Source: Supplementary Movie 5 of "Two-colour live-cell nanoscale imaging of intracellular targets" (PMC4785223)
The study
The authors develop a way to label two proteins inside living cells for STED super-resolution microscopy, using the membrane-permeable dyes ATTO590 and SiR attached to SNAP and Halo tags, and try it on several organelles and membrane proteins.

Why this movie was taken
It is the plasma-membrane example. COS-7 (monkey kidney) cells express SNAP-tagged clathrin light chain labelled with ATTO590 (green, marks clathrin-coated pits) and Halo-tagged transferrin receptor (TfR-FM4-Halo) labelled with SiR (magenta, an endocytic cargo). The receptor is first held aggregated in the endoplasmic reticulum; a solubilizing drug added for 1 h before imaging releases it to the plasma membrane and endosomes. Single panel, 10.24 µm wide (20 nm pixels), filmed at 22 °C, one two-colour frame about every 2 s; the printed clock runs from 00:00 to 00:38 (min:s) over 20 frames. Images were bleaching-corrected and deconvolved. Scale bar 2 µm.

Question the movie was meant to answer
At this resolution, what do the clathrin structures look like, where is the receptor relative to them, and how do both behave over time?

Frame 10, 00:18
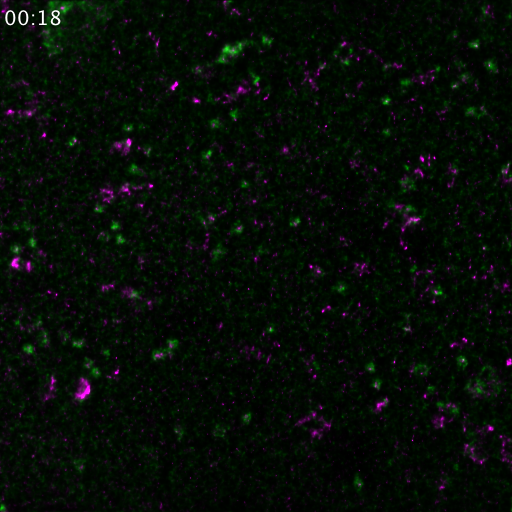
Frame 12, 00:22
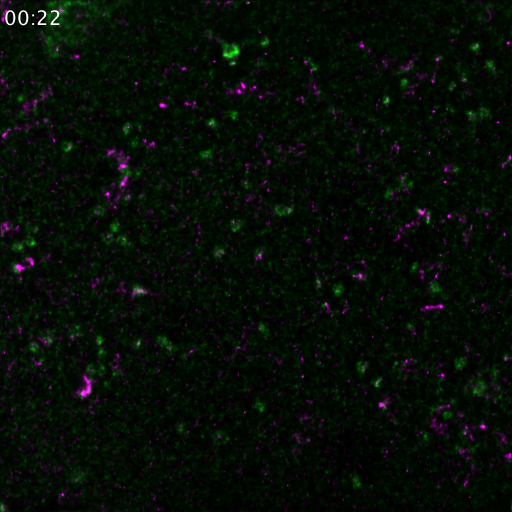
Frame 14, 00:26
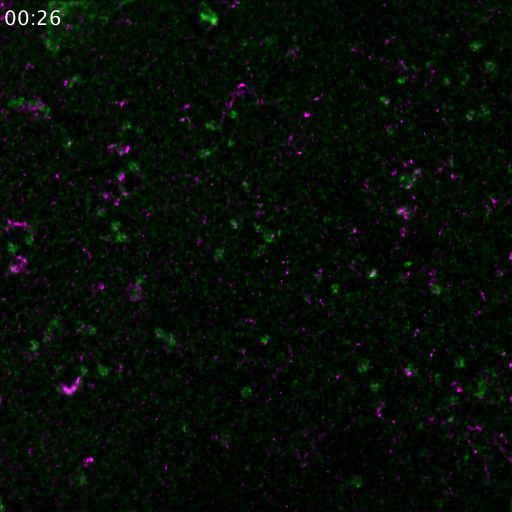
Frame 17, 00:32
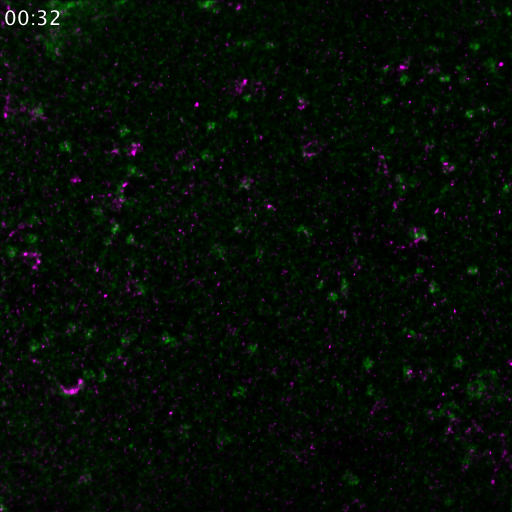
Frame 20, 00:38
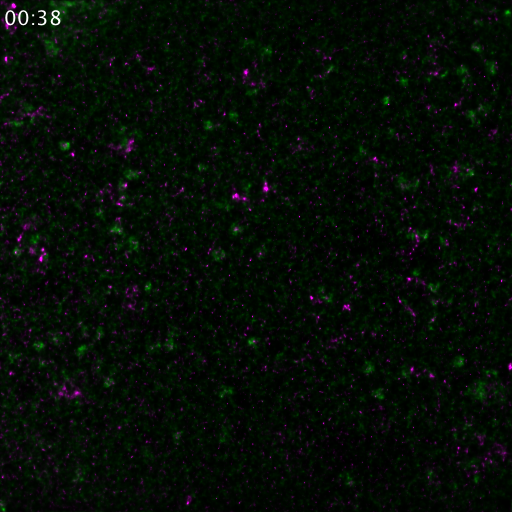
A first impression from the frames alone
Slow receptor endosomes appear to station themselves beside fixed coats. Seen: the upper receptor body lies roughly 0.6 µm short of its coat at 00:00, reaches it by about 00:16 and then mostly stays within about 0.3 µm of it to 00:38, apart from an excursion around 00:22-00:24. The tip of the lower body lies about 0.2-0.3 µm from a second coat in most frames from 00:24 on. The receptor bodies at the left edge and the large body also remain near long-lived coats. This is a third behaviour beside the brief passes and shared movement described in the notes. Known: sorting endosomes are moved by motors and can be held by cortical actin. Inference: a tethered endosome could receive newly uncoated vesicles or deliver receptor nearby. Cortical trapping of both structures, a receptor body fixed for another reason, or chance could look the same.

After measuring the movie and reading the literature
Slow receptor bodies sit near clathrin coats
In one live cell, 19 slow-moving patches of transferrin receptor together lay near clathrin coats in more frames than chance placement predicts, but no single patch stood out and none was shown to arrive, stop or be held there.

Receptor-rich bodies near clathrin coats could be endosomes waiting for new vesicles, or slow structures in a crowded cortex. The decisive tests (endosome marker, depth, actin loss, other cells) cannot be run here, and the one test of arrest came out against stationing.

Much of the described proximity is there; the arrival is not. The upper body's centre moves from 0.61 to 0.38 µm from its coat by frame 9. Its edge, however, was already 0.20-0.34 µm away in frames 1-8 and is 0.00-0.43 µm away later; its centre is within 0.3 µm in only 3 of 12 later frames. The lower body's edge is 0.06-0.22 µm from the second coat in frames 11-20, but it earlier overlapped a third coat and separates from it. Both bodies reshape continually.

Is it chance? For any one body it could be: none of 19 tracked bodies is significant alone. Together they are within 0.3 µm of a coat in 64% of frames against 37-42% expected; 15 of 19 exceed their own expectation, and dropping any one leaves p at or below 0.013. Tracks outside the featured regions agree (15 tracks, 56% vs 36%, p=0.01). But enrichment beside, rather than over, coats is absent in frames 1-8 (31% vs 33%) and appears only in frames 9-20 (54% vs 29%), when fading has cut detected bodies from 113 to 37.

Nearness is not tethering. Bodies are slower near coats in only 4 of 13 cases; this test would catch a halved speed but not a 25% drop. Bodies share time with one coat more than expected (45% vs 31%, p=0.017), yet just 1 of 19 stays for 80% of its frames, fewer than the null's 2.4. Steps of neighbouring bodies and coats correlate weakly (0.22; zero far away), which a tether, a common support or clathrin on the body could each give. Overlap is the strongest enrichment, and faint green lies in the lower body.

I favour shared location plus some clathrin on the bodies (about 65%, inferred), active stationing about 13%. Crosstalk of 0.4-1% is too small to matter.

The source paper shows frame 1, one ring and one vanishing pit, uses receptor clusters for resolution, and nothing found there treats bodies beside coats. The nearest opened paper tethers peripheral transferrin endosomes by myosin-Vb. What remains new is a pooled proximity in one cell.

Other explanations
1. Active stationing or tethering to pits, about 13%. For: late flank enrichment, same-coat share 0.45 vs 0.31, step correlation 0.22. Against: no slowing, 1/19 bodies stays >=80% with one coat (null 2.4), no early flank enrichment, no edge approach of the featured body.
2. Chance, with post hoc choice, as the whole account, about 10%. For: 0/19 bodies significant alone, featured pairs p=0.14-0.20, one cell. Against: pooled result and leave-one-out p<=0.013. For the two featured pairs taken alone chance remains a sufficient account.
3. Receptor patches in the plasma membrane rather than endosomes, about 10%. For: overlap is the strongest enrichment; Methods say receptor goes to both places. Against: branched, tubular, changing shapes.
4. Crosstalk or deconvolution, about 2%. Against: measured crosstalk 0.4% and 1.0%; flanking coats are separate objects in green.
Part of the leading account, not separable without AP2: green inside the lower body as endosomal clathrin.

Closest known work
Nearest opened: PMC2533098 (by keyword), myosin-Vb as a dynamic tether of peripheral transferrin endosomes in HeLa. Same: transferrin compartments held near the cell edge. Differs: perturbation study; passages read give no distances to clathrin pits.
PMC5469940 (opened by keyword): myosin VI tethers APPL1 endosomes to cortical actin, imaged by SIM. Same: endosomes held in the cortex, described as linking clathrin-coated vesicles to EEA1 endosomes. Differs: other marker; no pit distances in passages read.
PMC2731173 (opened by keyword): more motile clathrin objects mostly correspond to endosomes; supports endosomal clathrin. Differs: no receptor-body distances in passages read.
PMC7194439 (opened by keyword): incoming EGF receptor vesicles fuse with pre-existing EEA1 vesicles. Differs: other cargo, no stationing at pits in passages read.
PMC4571095 (abstract only, not opened): recycling vesicles with transferrin receptor tether to the plasma membrane.
Left as new: only a pooled nearness of 19 receptor bodies to clathrin coats in one cell. Ten title/abstract searches of open papers found no direct equivalent; that is a limited search.

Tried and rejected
Drift and repeats: rejected. Arrival by edge distance: not found. Slowing near coats: not found; calibrated by imposed slowing, it detects halving but not a 25% drop. Controls: inverted image gave 0-4 false coats per frame against 60-78; small receptor spots (15-40 px), expected inside coats, lay <0.1 µm from one in 21-25% vs 4%. Wrap-around placement replaced by placement inside the frame: pooled result holds. A dark void about 0.4 µm wide beside the second coat in averages of frames 12-20 gave inconsistent readings and is not claimed. The box for the large body in a check was misplaced; the a check track replaces it.

